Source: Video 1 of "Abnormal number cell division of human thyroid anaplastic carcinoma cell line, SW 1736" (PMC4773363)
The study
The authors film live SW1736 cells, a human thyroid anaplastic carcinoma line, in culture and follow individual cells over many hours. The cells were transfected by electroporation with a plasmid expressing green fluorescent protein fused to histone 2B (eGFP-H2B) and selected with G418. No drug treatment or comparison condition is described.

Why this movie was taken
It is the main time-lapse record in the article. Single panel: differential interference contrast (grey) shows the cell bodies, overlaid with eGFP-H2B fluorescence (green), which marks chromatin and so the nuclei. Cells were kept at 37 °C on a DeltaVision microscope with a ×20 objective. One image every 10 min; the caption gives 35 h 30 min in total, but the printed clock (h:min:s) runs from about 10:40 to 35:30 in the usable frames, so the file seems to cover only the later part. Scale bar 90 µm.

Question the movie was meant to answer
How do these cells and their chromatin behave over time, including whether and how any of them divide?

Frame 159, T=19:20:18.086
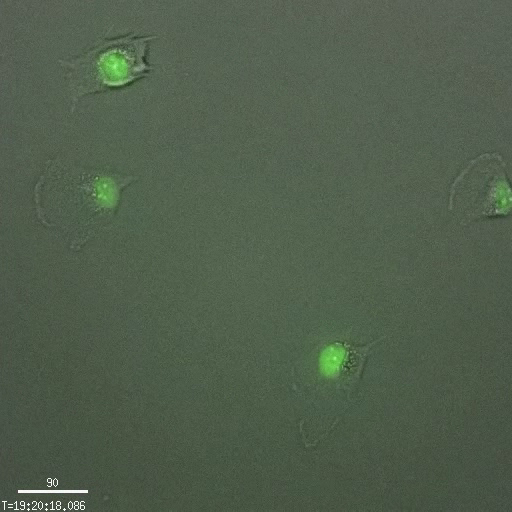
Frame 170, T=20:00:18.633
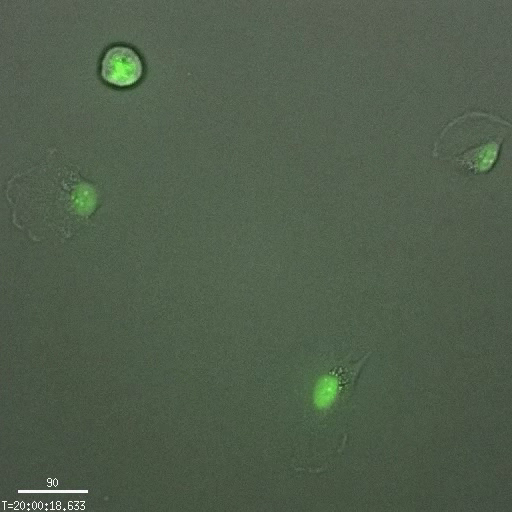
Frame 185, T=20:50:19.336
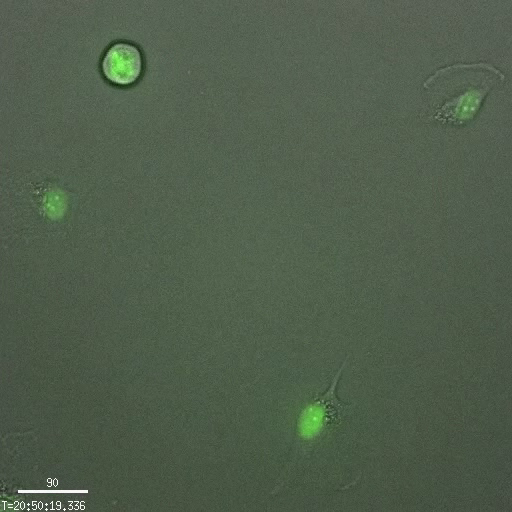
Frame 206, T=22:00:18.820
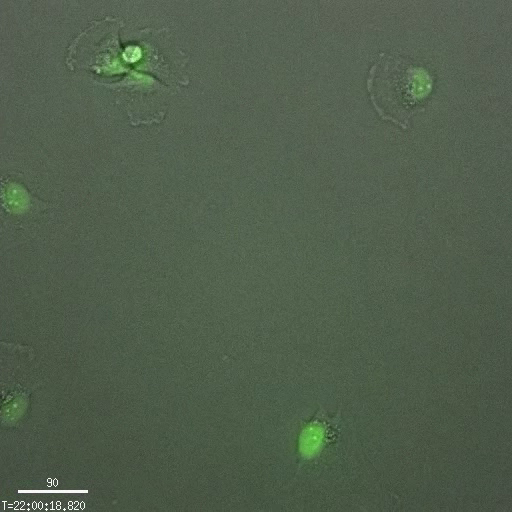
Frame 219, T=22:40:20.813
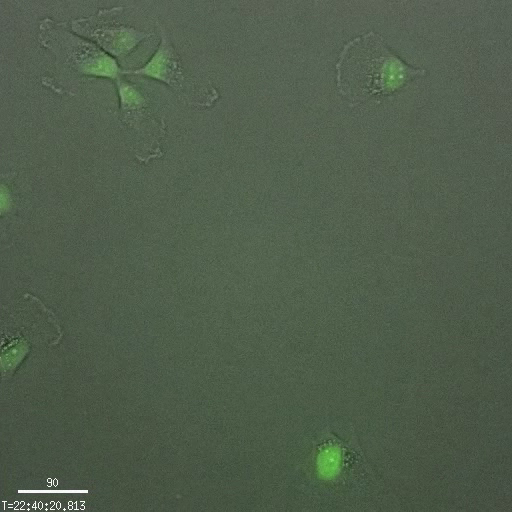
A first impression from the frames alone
One large-nucleated cell divides directly into four H2B-containing daughters, which all separate and re-spread. Seen: retraction and rounding at 19:10-19:30, one multi-armed chromatin figure until 20:50, at least four H2B masses with furrows by 21:00-21:10, four nucleated bodies by 22:40, and loss of the last visible link at 24:10-24:20. Known: multipolar divisions often fail cytokinesis, re-fuse or produce dying cells. Inference: four working spindle poles and four completed cleavages in one mitosis, probably in a polyploid cell with extra centrosomes. The three daughters still in view survive about 14 h. Poles are unlabelled and anaphase falls between two images.

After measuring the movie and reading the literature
One thyroid cancer cell divides into four
In one of one divisions seen in this film, a large cultured thyroid cancer cell rounds up once and splits into four separate cells that each carry chromatin, which is exactly the event the source article was published to report.

What cannot be tested comes first. Spindle poles, membranes and DNA content are not measured in this film, anaphase falls between two images, and there is one event in one movie. The mechanism is therefore inference.

The event itself is real: 1 of 1 divisions seen. A large, flat, isolated cell with the widest nucleus in the field retracts at 19:20 and is round by 19:30. It holds one lobed, X-like chromatin figure until 20:50. In the next distinct image, at 21:00, the chromatin is in several masses and the cell body is cut into blebbing lobes. The count is one mass before division and five at 21:00 to 21:10 in nearly all settings tried, then four at 21:20, while neighbour nuclei read one. The count drops when the lobes press together and is unsteady for the dim daughter later, so it is the area threshold and the images that give four separate nucleated cells at 22:40. The last thread I can see, between left and top daughters, is gone at 24:20. Three of four daughters are linked without a break to 35:30; the fourth leaves through the upper edge. Most of the 450 frames are repeats of 150 time points, which does not alter the sequence.

One multipolar mitosis with four separated products is by far the simplest reading. Exactly four poles is less certain, since five masses were counted, and a tripolar split with a second split has been filmed in another line. Polyploidy is likely but not shown: a smaller, brighter neighbour has almost the same total green signal.

The daughters take unequal shares of H2B, roughly 12, 30, 34 and 23 percent, although their sum falls short of the mother by a quarter or more. Unequal DNA shares are already known. The right daughter looks bilobed later, but a shape measure changes only slightly, and I could not follow any mass into it.

None of this makes the finding new. The source article is titled for this division, says one cell became four and one daughter became dinucleate, and shows it in both figures. Its statement that all daughters stayed alive goes slightly beyond the film. Divisions into three or four, and good daughter survival after spontaneous multipolar mitosis, are also in print. The first reader's 'seen' items hold, but the item is the paper's own headline, so I score it low.

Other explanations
1) Two-step segregation: a tripolar split with a second split of one pole, or two rapid bipolar splits (about 15%). It was filmed in HEK293 in PMC2289843. Not excludable at 10 min; no two- or three-body stage is seen. 2) Five poles or five masses, two of which end in one daughter (about 20%, overlapping the best reading). For: five peaks in 12/16 and 16/16 settings, with neighbour controls at one peak, and a later bilobed daughter. Against: four peaks at 194, and masses cannot be followed through the clump; a folded or blebbed mass could read as two. 3) A neighbour counted as a daughter (<2%): the mother is isolated and neighbours are segmented separately. 4) Death with fragments (<2%): all four re-spread and migrate. 5) Spliced or repeated frames (<1%): repeats only duplicate a time point.

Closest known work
Nearest: PMC4773363 (source, opened in full), same movie and same claim; nothing of the main finding is left as new. PMC2289843 (passages opened): H2B-GFP time-lapse of multipolar mitoses, including movies that end in four daughter nuclei, and highly variable DNA shares; other cell lines, with chromosome counts. PMC6721694 (passages opened): cites earlier work that 97% of binuclear HeLa cells form stable tri- or tetrapolar spindles giving three or four daughters; its own work is on heat-stressed lines. PMC13325660 (passages opened): spontaneous, mainly tripolar, mitosis in MCF10A with 99.4% daughter survival. PMC10858565 (passage opened): describes cancer cells dividing into multiple daughters that can fuse. Left over here: only a small detail of this one cell, five early masses before four cells.

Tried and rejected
Summed H2B as a DNA measure: the daughter sum is about 70-75% of the interphase mother, and the round mitotic cell reads 70,623-76,391 against 61,929-66,515 before, so the signal moves with rounding and focus; shares are approximate. Linking each of the five peaks to a daughter: failed, the clump changes shape between 194 and 209 and the count falls to 2 at 198. Solidity as proof of two nuclei in the right daughter: weak (0.952 to 0.929). Splicing or duplication: rejected.

